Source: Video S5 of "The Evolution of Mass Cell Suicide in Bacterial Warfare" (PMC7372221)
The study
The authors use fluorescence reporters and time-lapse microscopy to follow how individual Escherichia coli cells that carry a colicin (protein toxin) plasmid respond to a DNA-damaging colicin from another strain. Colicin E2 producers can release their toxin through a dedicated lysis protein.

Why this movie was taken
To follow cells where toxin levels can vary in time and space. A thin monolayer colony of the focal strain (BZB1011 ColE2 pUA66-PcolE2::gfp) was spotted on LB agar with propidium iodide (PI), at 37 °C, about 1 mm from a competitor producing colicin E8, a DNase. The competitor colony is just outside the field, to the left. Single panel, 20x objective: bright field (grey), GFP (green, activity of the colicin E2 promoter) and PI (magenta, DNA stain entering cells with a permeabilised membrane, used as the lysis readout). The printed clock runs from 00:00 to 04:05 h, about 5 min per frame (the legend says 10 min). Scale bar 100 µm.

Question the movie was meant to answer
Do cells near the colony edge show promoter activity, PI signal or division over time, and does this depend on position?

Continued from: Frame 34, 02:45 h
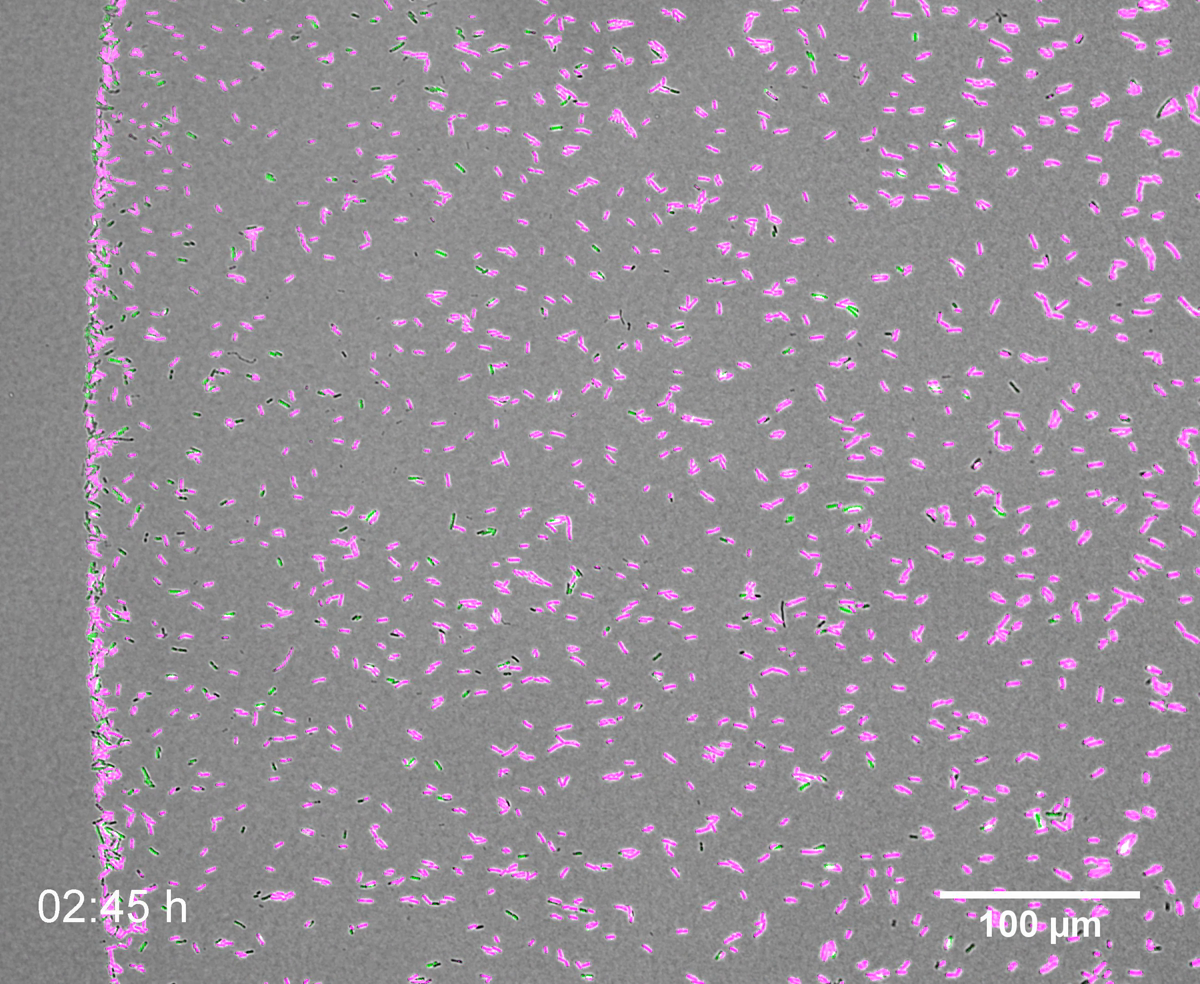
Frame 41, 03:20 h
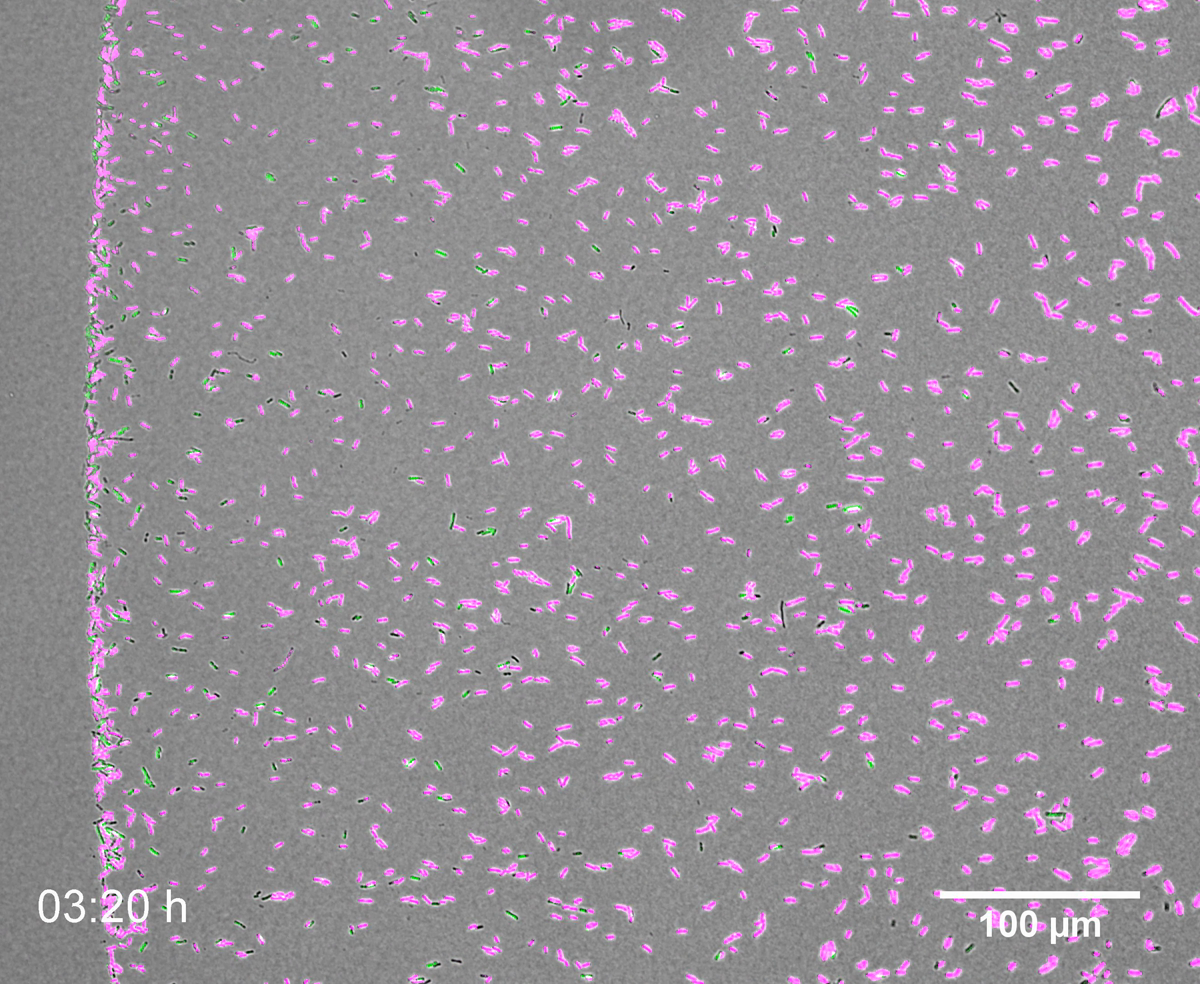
The lysis programme has almost run out of cells that can complete it. The last interior stragglers burst early in this interval: by 02:50 a GFP-bright rod in a deep-interior cluster is PI-positive, while its neighbour still holds GFP at 03:20. Only scattered cells follow, including one GFP-positive rod about two-thirds of the way in. PI-positive cells keep their rod outlines and places, so permeabilisation has not led to wholesale disintegration.

Most of the GFP-positive, PI-negative minority nearer the competitor has not changed for over an hour. That strengthens the idea that their lysis is stalled rather than late, probably because E8 damage or too little lysis protein stopped the programme.

Some dark rods also still exclude PI, so slow PI build-up is unlikely to explain them all. The long one in the interior was never part of the response: it has shown no GFP, no PI and no lengthening since the start, while the rods around it grew, induced and burst. It was probably inactive or dead before E8 arrived. Others may be intact but uninduced, or emptied cells whose DNA was degraded; these frames cannot tell which. No cell visibly divides and the margin has not advanced, so there is no sign of recovery.

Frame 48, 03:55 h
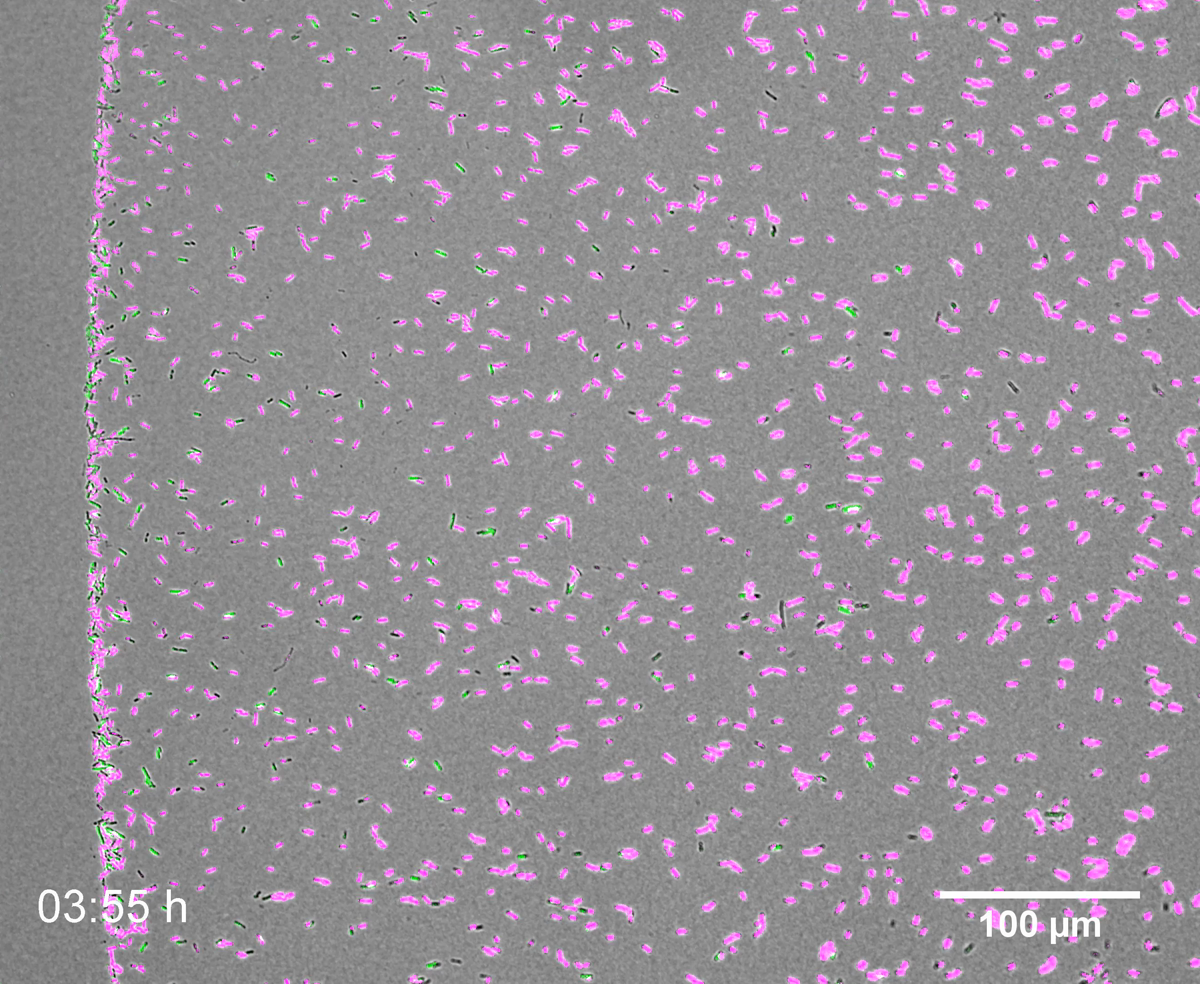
The lysis response is essentially over, and what changes now is the fate of the dead cells. The long filament inside the margin that died at 00:30 fades in PI, most steeply between about 03:30 and 03:45, and by 03:55 is an almost unlabelled ghost that keeps its outline. A few other rods, near the competitor and farther in, likewise turn dark, and through 03:50 PI labelling thins slowly nearer the margin, where lysis was earliest, more than in the deep interior. Bleaching may contribute, but loss in single cells beside strongly labelled neighbours suggests that DNA is being degraded or is leaking out. Colicin DNases or the cells' own nucleases could do this; PI cannot tell which. Many interior rods also appear to keep PI only toward the middle at 03:55, but this comes on abruptly with a change of focus and is weak evidence of DNA loss.

This makes it likelier that some of the PI-negative dark rods are emptied cells rather than uninduced survivors, so PI at late times undercounts lysis.

Most of the GFP-positive minority nearer the competitor is unchanged, consistent with stalled lysis. I see no division or margin advance, so no recovery.

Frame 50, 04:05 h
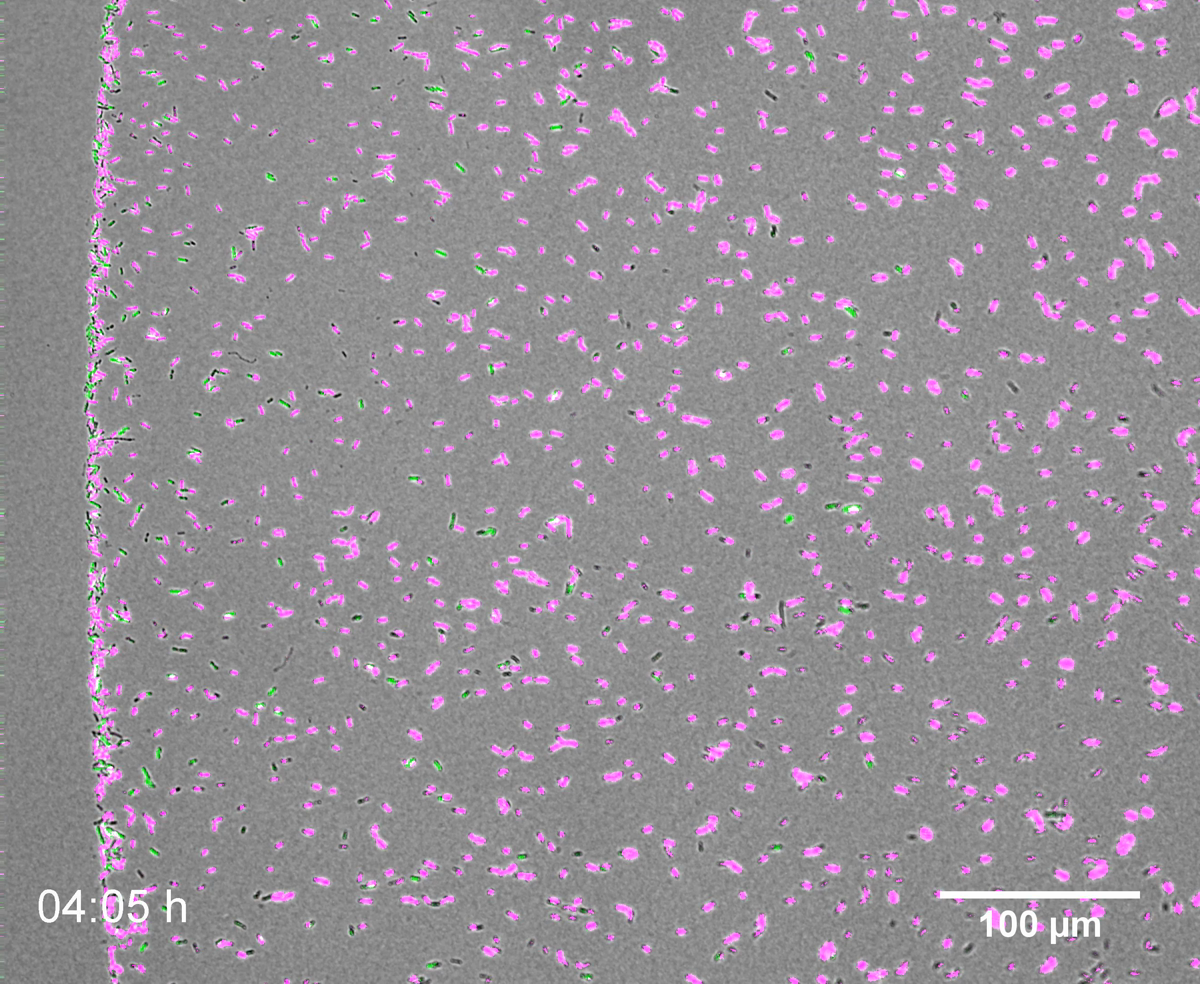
The population has reached its end state, with most cells permeabilised and no new wave of induction or lysis. In the deep interior many isolated rods now seem to hold PI only as a small central patch with dark ends, but this is probably mostly loss of focus: PI-labelled clusters there blur and round up as single rods shrink, and total PI signal falls by only about 7% in these ten minutes. Some true DNA loss could be hidden within it. Better evidence comes from nearer the competitor, where PI-labelled cells stay sharp: a small rod has gone dark beside strongly labelled neighbours, and the filament remains an almost unlabelled ghost, as expected if DNA is degraded or leaks from old ghosts.

The GFP-positive, PI-negative minority is unchanged, so its lysis remains stalled and its viability unknown. Over the whole movie, promoter activity and then lysis began nearer the competitor and moved inward, consistent with an inward-diffusing toxin. Rods at every position grew and many divided during the first hour or so, with growth stopping first nearest the competitor. I saw no division or regrowth after mass lysis, and the margin never advanced, so the response ended in mass death without visible recovery.

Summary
These *E. coli* sense DNA damage and answer by making and releasing their own colicin. E8 diffusing from the competitor probably breaks DNA, RecA triggers LexA cleavage, and the ColE2 operon opens, making E2 and its lysis protein.

At 00:00, only scattered cells expressed GFP, probably from spontaneous SOS induction. For the first hour rods grew slowly and many divided. GFP rose from about 00:40-00:45, by 01:10 was commonest from the margin to mid-field, and reached most interior rods by about 01:30. In single rods PI typically followed GFP by 40-45 minutes at every depth, rising sharply around 01:30-02:00 nearer the competitor and mostly finishing in the deep interior by 02:30. GFP vanished as PI appeared, as expected if lysis protein makes the envelope leaky; plasmid-free cells in the authors' companion movie mostly induce GFP without PI. Released E2 was not visible; it might have reinforced the later spread, but the gradient at 01:10 preceded mass lysis.

From 02:45, few cells changed state. A GFP-positive, PI-negative minority persisted, while some ghosts lost PI. The colony never advanced.

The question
The movie answers yes for all three, most clearly for promoter activity and PI. Promoter activity depended on position early: at 01:10 over half the cell area from the margin to mid-field was GFP-positive, against under a fifth in the far interior. By 02:10, most cells nearer the competitor were PI-positive while many interior cells still held GFP; by 03:20 the interior had lysed more completely.

Division occurred before lysis, near and deep: by 01:10 rods had grown to about 1.4-1.5 times their starting area and many were paired daughters. Between 01:10 and 01:30, intact rods nearest the competitor stopped enlarging while those farther in gained 10-20%, so growth arrest also appears to depend on position, though few near rods were still intact. Whether division rate itself varies needs tracking. I saw none after mass lysis. Without a toxin-free control in view, E8 as the cause is inferred.

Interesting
1. Stalled cells: GFP-positive, PI-negative cells persist from 02:10 to 04:05, mainly nearer the competitor and hardly at all in the deepest quarter. Their GFP stopped rising by about 01:45, nearly as bright as in neighbours about to lyse. Heavy early damage may stop expression before lysis protein suffices. I am confident of the pattern, unsure of the cause. Test: vary E8 dose, report lysis-protein levels, and transfer cells to toxin-free medium to check viability.

2. Fading ghosts: the filament that died at 00:30 loses PI by 03:55 while neighbours stay labelled, suggesting DNA degradation or leakage. I am fairly confident for this cell; the shrinking interior PI patches at 04:05 are probably mostly defocus. Test: label the nucleoid independently, use nuclease-inactive colicins, and control for bleaching and focus.

3. GFP loss before PI: some interior rods darkened before gaining PI, perhaps because proteins escape before DNA staining becomes visible. Confidence is moderate, given five-minute sampling. Test: image every few seconds with tagged E2, GFP and PI, with and without the lysis gene.

